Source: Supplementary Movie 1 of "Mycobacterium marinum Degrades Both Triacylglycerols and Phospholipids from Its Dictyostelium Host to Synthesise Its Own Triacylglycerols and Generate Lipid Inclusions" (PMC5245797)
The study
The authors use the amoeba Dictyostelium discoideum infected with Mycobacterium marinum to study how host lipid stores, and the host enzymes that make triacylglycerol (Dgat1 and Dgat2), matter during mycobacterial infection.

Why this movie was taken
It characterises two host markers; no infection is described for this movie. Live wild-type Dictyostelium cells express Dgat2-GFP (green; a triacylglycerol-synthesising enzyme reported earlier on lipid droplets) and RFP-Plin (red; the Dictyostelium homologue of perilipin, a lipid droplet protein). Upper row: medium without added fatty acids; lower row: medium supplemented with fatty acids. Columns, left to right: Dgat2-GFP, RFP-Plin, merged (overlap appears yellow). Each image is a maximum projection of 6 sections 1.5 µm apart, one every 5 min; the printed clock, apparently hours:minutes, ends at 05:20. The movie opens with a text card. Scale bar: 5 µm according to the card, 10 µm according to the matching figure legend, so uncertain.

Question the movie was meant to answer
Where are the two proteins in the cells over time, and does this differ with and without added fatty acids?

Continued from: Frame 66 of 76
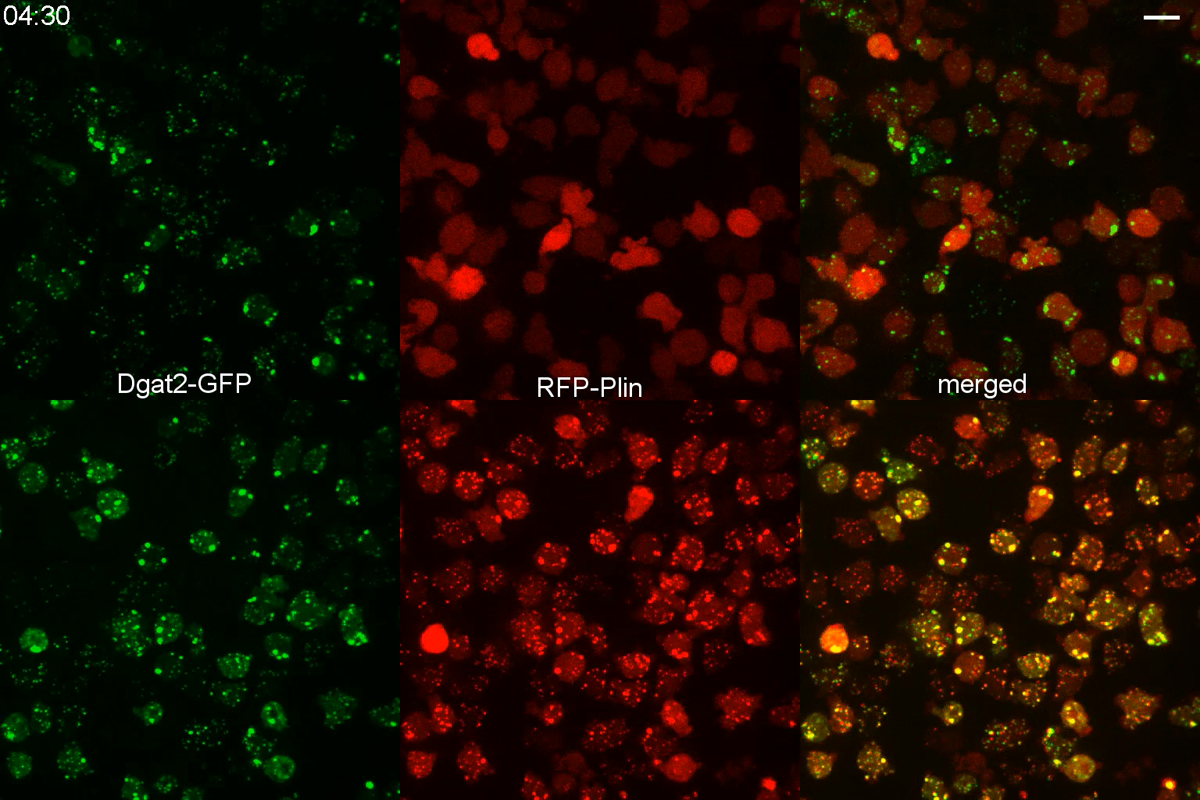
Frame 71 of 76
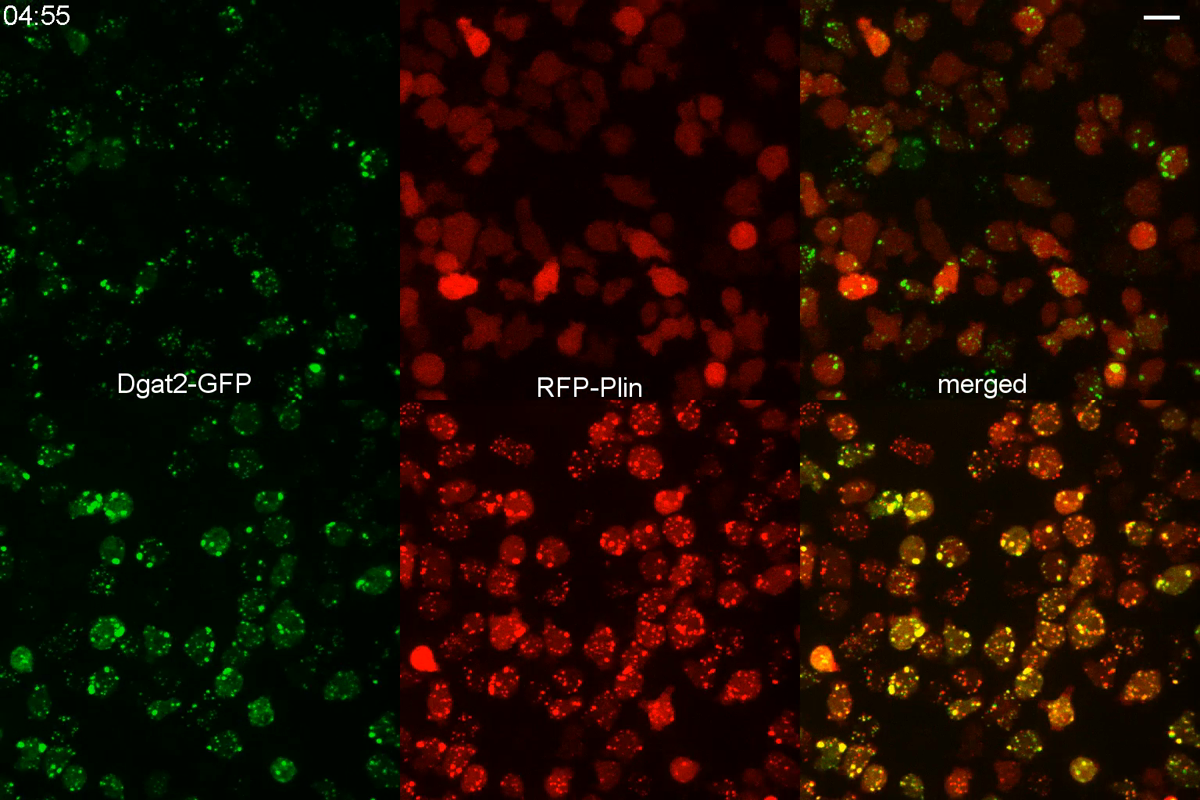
Fed amoebae hold their stores as lasting bodies carrying both proteins. Several rounded fed cells barely move between 04:30 and 04:55, so they can be followed: they keep a few large spots positive for Plin and Dgat2-GFP, mostly near the margin, as the spots change position. Persistence within the same cells makes enzyme-bearing droplets much likelier than chance overlap. The large spots show no clear growth, and droplet clusters could look the same.

Dgat2-GFP is also spread as a faint haze between spots in many of these cells. This is probably enzyme still in the ER, although out-of-focus light could add to it. A Dgat2-rich, Plin-poor fed cell beside one of them shows more mixed spots by 04:55, but contact with its neighbour makes that uncertain.

Unfed cells keep rearranging as lobed, crawling amoebae with smooth Plin. Many fed cells look rounder and move less; heavy fatty acid loading may slow them, but crowding or local adhesion could too.

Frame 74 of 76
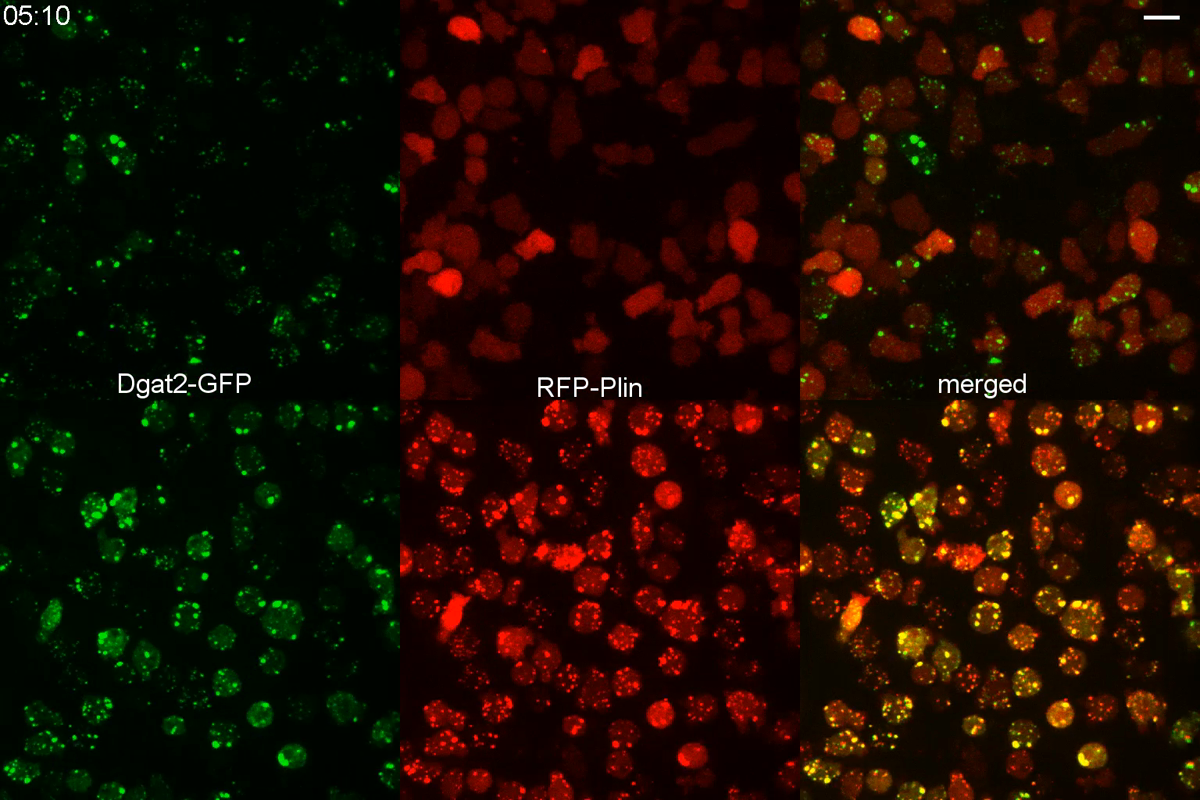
Fed amoebae keep their droplets but move them around inside the cell. One large fed cell stays in place while its big Plin spots shift around the margin, gathering along its upper edge by 05:10, several of them with Dgat2-GFP. Cytoplasmic flow or motor transport could do this, and clustering there would mimic growth.

The Dgat2-rich, Plin-poor fed cell now stands apart from its neighbour in several views and still carries some mixed spots beside spots without visible Plin. Contact therefore cannot explain all the overlap, and sharing varies within one cell, perhaps because little tagged Plin is available.

A bright fed amoeba goes from teardrop to rounded, ragged and then elongated as it moves, so feeding does not immobilise every cell; its Plin stays largely diffuse with some mixed spots. By 05:10 a ragged, coarse Plin-bright body with little Dgat2 lies among fed cells, either a loaded amoeba or an aggregate. Unfed cells keep crawling with smooth Plin.

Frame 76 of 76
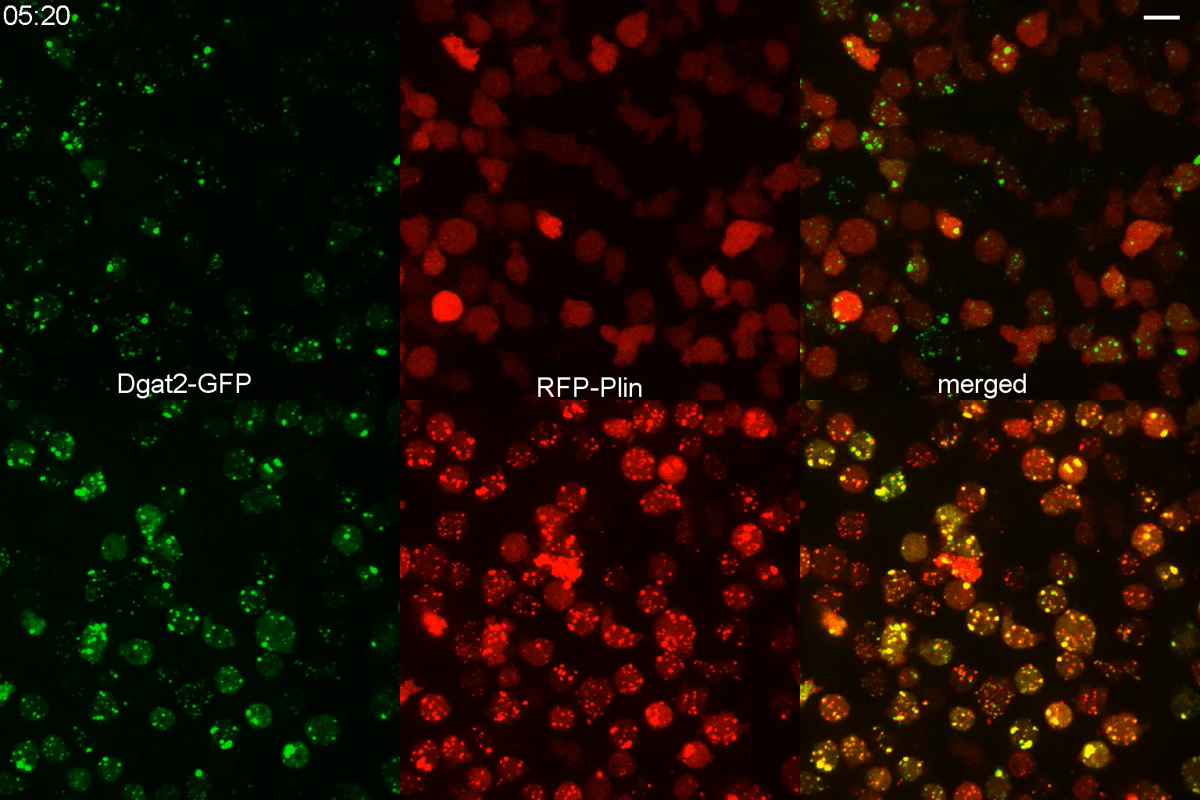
Fed amoebae end the movie with Plin and Dgat2 still sharing droplet-like bodies, which they move without visibly using up. In the large, nearly stationary fed cell, the Plin spots gathered along one edge at 05:10 are spread around the cell again by 05:20, so that gathering was reversible clustering rather than fusion into a bigger droplet. A bright, rounded fed amoeba that crawls up to a speckled neighbour keeps a few large mixed spots within abundant diffuse Plin, so a large free pool does not mean a cell lacks droplets.

The ragged Plin-bright body changes outline and extends toward Dgat2-rich cells while its core still lacks Dgat2, which favours an aggregate pulled by neighbours.

Unfed cells still crawl with smooth Plin around Dgat2 spots. Feeding therefore mainly changes where Plin sits, probably by giving it stored lipid to coat at sites that also carry Dgat2. Without a neutral-lipid dye, the movie cannot show what the unfed Dgat2 spots contain.

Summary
Dictyostelium amoebae given fatty acids gradually place Plin on internal bodies that also carry Dgat2, while unfed cells hardly do so. In other eukaryotes, DGAT enzymes make triacylglycerol at the ER, it buds off as droplets, and perilipins bind their surface from the cytosol. At 00:00 most Plin is cytosolic in both cultures and Dgat2-GFP is already punctate. Fine Plin specks appear within a few fed cells by 01:15 and many by 01:30; by 02:35 most fed cells are speckled. Sharing with Dgat2 builds without a sudden step: fed and unfed cells part at about 01:15, and the share of fed Dgat2 spots carrying Plin reaches about a quarter at 01:30, over half by 02:35, 80% by 03:50 and 90% at the end. Nearly stationary cells keep mixed spots between 04:30 and 04:55, which argues against chance overlap. Plin at Dgat2 spots is still brightening late across the culture, with diffuse Plin remaining between spots. Fed cells have therefore probably built a droplet store that keeps growing and moves about inside the cell. Elsewhere, palmitate gives Dictyostelium abundant droplets within 3 h (PMC5612234), and perilipin is one of their coat proteins (PMC10259473). Unfed cells keep Plin almost smooth around Dgat2 spots to the end.

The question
The movie answers clearly for Plin and largely for Dgat2. Without added fatty acids, RFP-Plin stays cytosolic and Dgat2-GFP stays in separate spots (frames 34, 47, 59 and 76). With fatty acids, Plin moves onto spots over hours, and these increasingly coincide with Dgat2 (about a third of Dgat2 spots at frame 34, nearly six in ten at 47, 80% at 59, 90% at 76). About half of the fed Plin spots still lack visible Dgat2-GFP, partly because many cells express little of it. Dgat2 spots exist before Plin arrives, and after about 01:20 they become neither more numerous nor much brighter while Plin at them rises about sevenfold. This favours Plin joining existing Dgat2 sites, although single spots cannot be followed at 5 min intervals and some may be new. What the spots contain is not shown here. In the same paper's Bodipy movie (S4), fed wild-type cells also gain brighter internal spots over hours, which supports neutral lipid.

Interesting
1. Unfed cells hold Dgat2 spots without Plin, even one with almost no RFP-Plin (frame 59). These could be ER sites waiting for substrate, or clusters of overexpressed enzyme. The pattern is certain, its meaning is not. Tag endogenous Dgat2, add ER and neutral-lipid dyes, and follow single spots at short intervals after feeding.

2. Fed cultures contain irregular, Plin-bright, Dgat2-poor clumps that cells seem to bunch and pull apart (frames 34 and 76). Early on, only about a third of the coarsest Plin bodies carry Dgat2; by 04:30 nearly all do, so large droplets have replaced clump material as the typical coarse body. The clumps may be fatty acid aggregates, fluorescent themselves, that cells could engulf; loaded or dying cells remain possible. Confidence is moderate for aggregates and low for uptake. Image fed medium without cells, fed cells without RFP, and cells with an endosome marker.

3. Many fed cells end rounder and shift less between time points than before (frame 76), a change unfed cells do not show. Fatty acid load could alter adhesion or motility, but the fed field also becomes more crowded. Confidence is moderate for the change and low for its cause. Track cells across fatty acid doses at equal density, with and without Dgat1 and Dgat2.

